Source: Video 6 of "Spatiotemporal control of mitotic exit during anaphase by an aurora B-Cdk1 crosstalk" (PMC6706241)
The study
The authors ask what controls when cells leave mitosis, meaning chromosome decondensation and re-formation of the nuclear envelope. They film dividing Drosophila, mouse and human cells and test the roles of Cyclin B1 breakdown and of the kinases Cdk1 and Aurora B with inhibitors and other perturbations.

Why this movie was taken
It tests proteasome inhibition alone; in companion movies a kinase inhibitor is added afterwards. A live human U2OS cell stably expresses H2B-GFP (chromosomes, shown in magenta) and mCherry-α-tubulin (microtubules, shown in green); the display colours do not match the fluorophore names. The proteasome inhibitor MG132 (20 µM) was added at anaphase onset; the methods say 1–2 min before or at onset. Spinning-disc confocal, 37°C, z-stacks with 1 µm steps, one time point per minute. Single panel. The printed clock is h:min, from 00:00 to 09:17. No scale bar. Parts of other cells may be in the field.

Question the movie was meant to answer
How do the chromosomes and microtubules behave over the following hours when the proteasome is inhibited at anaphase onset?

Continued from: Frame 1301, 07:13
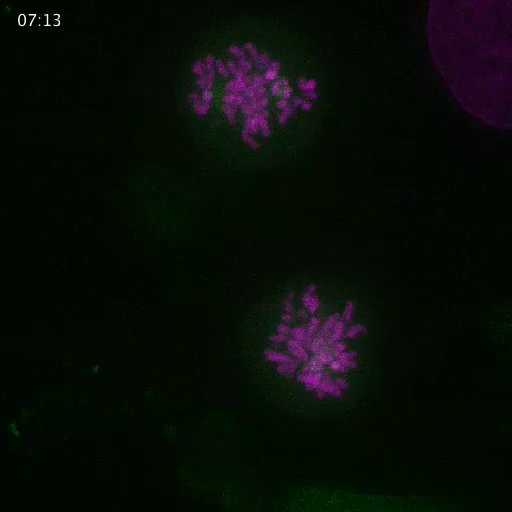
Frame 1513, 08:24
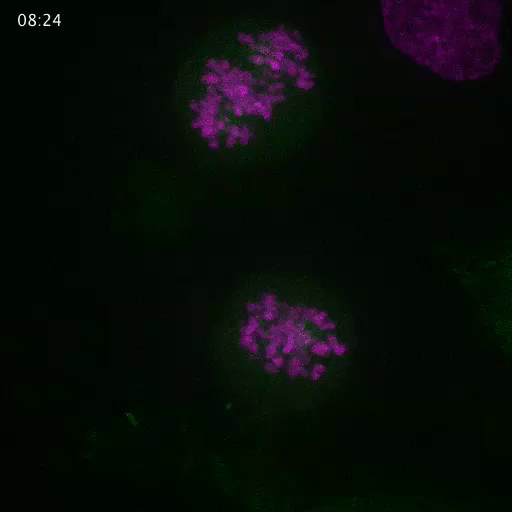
Both daughters are still in mitosis beyond eight hours, and the one nearer the interphase nucleus keeps its spindle rotating. From 07:13 to 08:24 its two tubulin foci and their chromatid groups go round in the same sense as before by slightly more than one full turn, about 5° per minute, with a brief slowing near 08:05 to 08:15. A steady one-way turn needs a lasting bias, such as unequal cortical dynein pulling on the two asters or slow rolling of the rounded cell; randomly fluctuating pulls would reverse it. It ends with a belt between two polar chromatid groups, a gap that also opened and closed earlier, so this is not evidence of a second anaphase.

The far daughter's rosette persists through 07:37, then the array lengthens crosswise. By 08:12 chromatids ring both poles around a crowded middle, but by 08:24 they form a loose, compact cluster again. Tipping of a bipolar spindle remains the simplest explanation. From 07:49 to 08:12 this spindle also lies off-centre toward its sister within the soluble tubulin halo, consistent with uneven cortical pulling.

Many H2B-GFP chromatids now look shorter and rounder. Human chromosomes held in mitosis keep shortening and thickening for hours (PMC12592473), but end-on viewing could contribute. Nuclear reassembly has not begun.

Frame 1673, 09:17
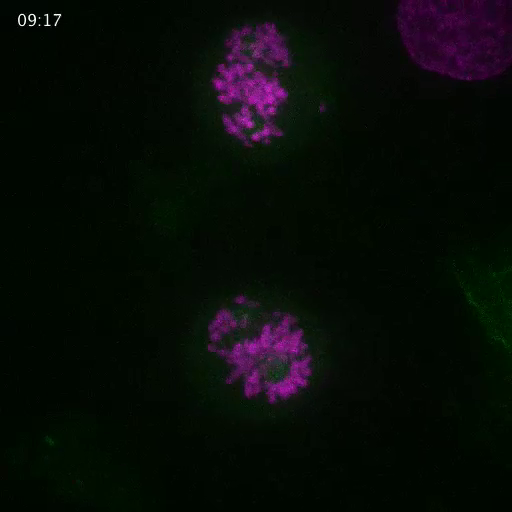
Both daughters are still in mitosis at 09:17, over nine hours after the sisters parted, and both spindles are again plainly bipolar. The daughter nearer the interphase nucleus turns its spindle a little over half a turn more in the same sense until about 08:54, then the rotation slows. It shows a belt between two polar groups at 08:51, compacts by 09:08, and shows the belt again at 09:17. One chromatid, trailing at 09:00, now lies alone in the cytoplasm, probably having lost or never secured a stable attachment. The far daughter stays a compact cluster until about 08:51, then extends crosswise by 09:00. By 09:17 it has tilted, with most chromatids ringing one tubulin focus and few at the other.

The far daughter's rods look elongated again, so the roundness I noted at 08:24 was probably partly end-on viewing.

Nuclear reassembly never begins, and no second anaphase is seen. Blocking proteolysis after sister separation therefore let cytokinesis-like furrowing proceed, then held both daughters in mitosis. Stabilised Cyclin B1 sustaining Cdk1 is the likely cause, but MG132 spares many proteins, so Cdk1 inhibition is the needed test.

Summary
Leaving mitosis requires the proteasome twice over: securin destruction lets sisters separate, and Cyclin B1 destruction lowers Cdk1 so that nuclei can re-form. MG132 added at anaphase onset appears to uncouple these steps. The cell starts at metaphase (00:00), separates its sisters by 00:05, builds a probable central spindle by 00:08 and starts to furrow by 00:09. Cdk1 activity therefore probably fell partway. The daughters then round up instead of rebuilding nuclei. Their chromosomes spread from the poleward groups into rosettes around tubulin-rich centres (00:45–01:08), and these arrays become elongated and apparently bipolar by about 01:20. For the next eight hours the spindles tilt and rotate, while chromatids gather into loose belts and disperse again; from 06:28 to about 08:54 the spindle nearer the interphase nucleus turns steadily one way, more than two full turns. A faint tubulin-containing thread still links the daughters to about 02:10. H2B-GFP remains in condensed rods to 09:17. Preserved and newly made Cyclin B1 probably sustains Cdk1, with motors still working on chromatids that have no sister to balance tension. Tubulin signal is weaker late, perhaps through bleaching.

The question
The movie answers the descriptive question clearly for this cell. With the proteasome inhibited, anaphase and furrowing go ahead, but chromosomes stay condensed for over nine hours, without visible nuclear reassembly or a second anaphase. Microtubules return to mitotic spindles instead of an interphase array. Frames at 01:08 (rosettes), 02:15 (bipolar spindles), 04:07 (belt in one daughter) and 09:17 (both still condensed) show this best. It answers the cause only partly: neither marker reports Cyclin B1, Cdk1 or the nuclear envelope, MG132 spares many proteins, and there is no untreated control here. Companion movies help. Another MG132-arrested U2OS pair stays condensed for almost seven hours with an Aurora B inhibitor added (Video 8), whereas a third, given a Cdk1 inhibitor 90 minutes after anaphase onset, loses its spindles and merges its chromatids into smooth masses within roughly 15 minutes (Video 10). That points to Cdk1 as what holds the arrest. Completion of abscission cannot be judged.

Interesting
1. The chromosomes go backwards, from anaphase groups to separate prometaphase-like arms (00:35–01:08). Cdk1 may rise again through new Cyclin B1 synthesis, and KIF22, which Cdk1 keeps active (PMC9302971), could push the chromosomes. The reversal is clear; the cause is a guess. A Cdk1 activity sensor with tagged Cyclin B1, with and without blocking its synthesis, would test it.

2. Each daughter forms a rosette, then an apparently bipolar spindle by about 01:20, without an intervening interphase. Centrioles inherited as a pair may disengage and make two poles. I am fairly confident of bipolarity, less so of its origin, because tilt could have hidden a second pole. Centrin and pericentrin imaging, or prior centriole depletion with centrinone, would test it.

3. Chromatids that should be single still gather into belts (02:46, 03:15, 03:59), then lose them. In the Drosophila companion (Video 5), chromatids even return to a lasting plate-like belt, so this is not peculiar to one cell. Merotelic attachment and chromokinesins could centre them weakly. The belts are convincing; the mechanism is uncertain, and tilt affects their sharpness. Kinetochore imaging with cold-stable microtubules, plus Kid and Kif4A depletion, would separate the two contributions.

4. The late rotation is steady and one-way, about 5° per minute, in a nearly stationary cell. Biased cortical dynein or rolling of the cell could drive it; a cortical marker with dynein inhibition would tell them apart.

